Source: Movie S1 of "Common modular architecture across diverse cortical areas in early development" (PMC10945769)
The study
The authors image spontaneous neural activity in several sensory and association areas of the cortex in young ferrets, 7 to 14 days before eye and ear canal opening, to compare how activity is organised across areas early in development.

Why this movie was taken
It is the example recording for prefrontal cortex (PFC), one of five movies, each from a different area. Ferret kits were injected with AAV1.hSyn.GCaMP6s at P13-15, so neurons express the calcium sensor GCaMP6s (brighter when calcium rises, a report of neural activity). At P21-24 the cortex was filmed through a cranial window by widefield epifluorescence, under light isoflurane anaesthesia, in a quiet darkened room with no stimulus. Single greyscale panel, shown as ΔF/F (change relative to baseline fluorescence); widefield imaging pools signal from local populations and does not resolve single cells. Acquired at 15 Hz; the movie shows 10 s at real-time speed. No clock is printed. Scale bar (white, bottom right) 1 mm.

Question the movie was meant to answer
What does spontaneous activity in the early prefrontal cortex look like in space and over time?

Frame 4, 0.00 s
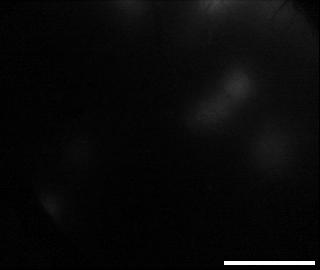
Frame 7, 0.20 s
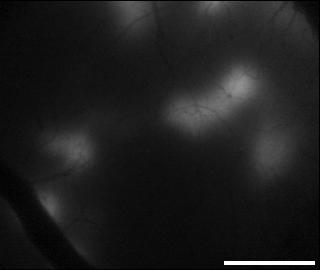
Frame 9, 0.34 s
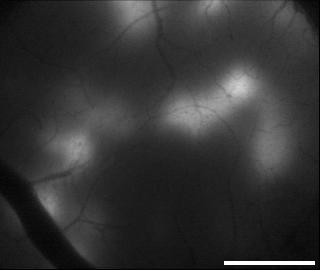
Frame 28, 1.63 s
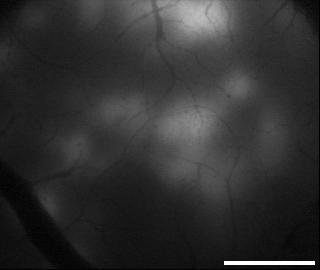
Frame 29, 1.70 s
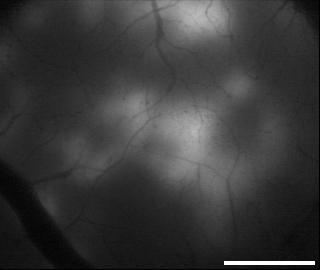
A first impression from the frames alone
Centre and surround alternate: the first and fifth ensembles leave out the territory that dominates the second. Seen in frames: the first event forms an arc of patches around a large dark area. The second event then fires most strongly inside that area. In the fifth ensemble (8.84-9.39 s) the band, its faint descending limb, the late small population and the arm again lie around the central footprint, which stays dark. Inference: this resembles two partly opposing patterns rather than free recombination of modules. The first event matters here: the centre was left out before it had fired in this movie, so depression after heavy firing is not needed to explain its absence in the fifth, although activity before the recording is unknown. In other work, lateral inhibition in young ferret visual cortex produces complementary active and inactive domains, which is one possible basis.

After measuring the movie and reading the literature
Neighbouring cortical patches fire in different bursts
In ten seconds of activity in young ferret prefrontal cortex, the middle of the patch that fires hardest in one burst stays weak in two other bursts, but so few bursts cannot separate opposition from chance, and the source paper already shows that neighbouring patches there tend not to fire together.

The test this claim needs, seed correlation across many prefrontal bursts, cannot be run on one 10 s movie with seven activity peaks. What follows is therefore a judgement on very few events.

Before eye and ear canal opening, ferret prefrontal cortex fires in bursts, each lighting a different set of patches. In the first, an arc of patches lights up; in the second, a central territory fires hardest; in the fifth, a band, a spot and a lower arm light up while the centre stays weak. The first reader proposed two partly opposing patterns.

After removing indicator decay, the fifth burst covers none of the central footprint, but so sparse a burst covers only 7% by chance (P=0.38). The first covers 15% against 20% by chance (P=0.40): its inner arc overlaps the footprint's upper edge, while the core and lower centre are weak. Both together are within chance (P=0.18), or borderline, P=0.058, if the overlapping strip is cut away after the fact.

Several measurements favour opposition. First and fifth maps resemble each other (r=0.32, P=0.014) and the fifth is weakly opposed to the second (r=-0.21, P=0.049), uncorrected for five pairs. Centre and arc input correlate at -0.58 over the six remaining epochs, too few to test, and the arc's brightest patch is unusually weak in the second burst. I had read the inner arc as firing with the centre; an equal-distance control shows scattered light could explain that, so I drop it.

Other measurements favour ordinary variety. Activity at frames 22-26 lies in both footprints above chance. Bursts that largely miss the strongest burst's territory occur in 4 of 4 movies of other areas, while opposed maps occur only in PPC.

Recent central firing is an unlikely reason for the first omission: the centre is almost black in frame 1, which by its decay rate puts any comparable burst some seven seconds earlier (inference). Depression remains possible for the fifth. Inhibition was not measured.

The source paper already reports variable bursts, positive and negative correlations over millimetres, and constrained combinations in PFC. It plots negative territory around PFC seeds, negative correlation between neighbouring PFC cells and PFC events favouring opposite sides of a field. The observation is thus partly real, its opposition unproven here, and its general form known. About 70% ordinary variety, 23% partly opposing networks.

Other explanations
1. Partly opposing networks shaped by effective lateral inhibition (about 23%). Test needed: negative seed correlation over many events; cannot be run here. For: the against-list above; PFC negative correlations at about 0.3-0.6 mm in the paper; lateral suppression in ferret visual cortex. Against: direct overlap tests are within chance; the core trace rises from 14 to 28 units in the fifth event rather than dipping, though scattered light could cause that rise and hide suppression.
2. Depression after the centre's own burst (about 5%). Test needed: dependence on time since last burst; one recording is too short. For: about 4 s separate the centre's last firing (about frame 64) from the fifth event. Against: it cannot easily explain the first event; the centre is at 1.4 grey levels in frame 1, so with a 1.36 s decay a burst as bright as the second would lie about 7 s earlier or more (inference; display clipping untested).
3. Display, saturation or vessel artefact (below 2%). The first and fifth events are unsaturated in the centre, and the large vessel was masked.
4. A cascade from the arc into the centre: frames 22-26 bridge the two, but the core half-rises before the inner arc (27.5 v 28.5) and both peak near frame 30, so no simple front is shown. Compatible with the best explanation.

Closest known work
Nearest: PMC10945769 (source, opened): same area and method, 1,252 PFC events, positive and negative module correlations, and alternating cell groups in Fig. S7. What is left as new is only the description of this one sequence in Movie S1.
PMC11795307 (opened, passages): same five areas including PFC at older ages, positive and negative long-range correlations; proposes but does not test lateral inhibition outside V1.
PMC11109213 (opened, passages): ferret visual cortex before eye opening, local facilitation and lateral suppression tested by optogenetics; not PFC.
PMC8654369 (opened, passages): positively and negatively correlated domains in inhibitory neurons of ferret V1.
PMC12160389 (opened, passages): repeated motifs of shifting modules within V1 events at 50 Hz; not PFC.

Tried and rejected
- Co-firing of the inner arc with the centre in the second burst: rejected as evidence after the equal-distance control (44th percentile).
- A travelling front from arc to centre: not supported.
- A dip of the centre in the fifth event: none seen, but scattered light limits the test.
- Exclusion beyond chance: not reached for whole footprint or core (P=0.18, 0.20); borderline for a trimmed region chosen afterwards (P=0.058).
- Positive control for the overlap measure: it finds overlap where visible (frames 41-45, 52% v 24% by chance, partly saturated; V1 57% and 41% v 20% and 7%).

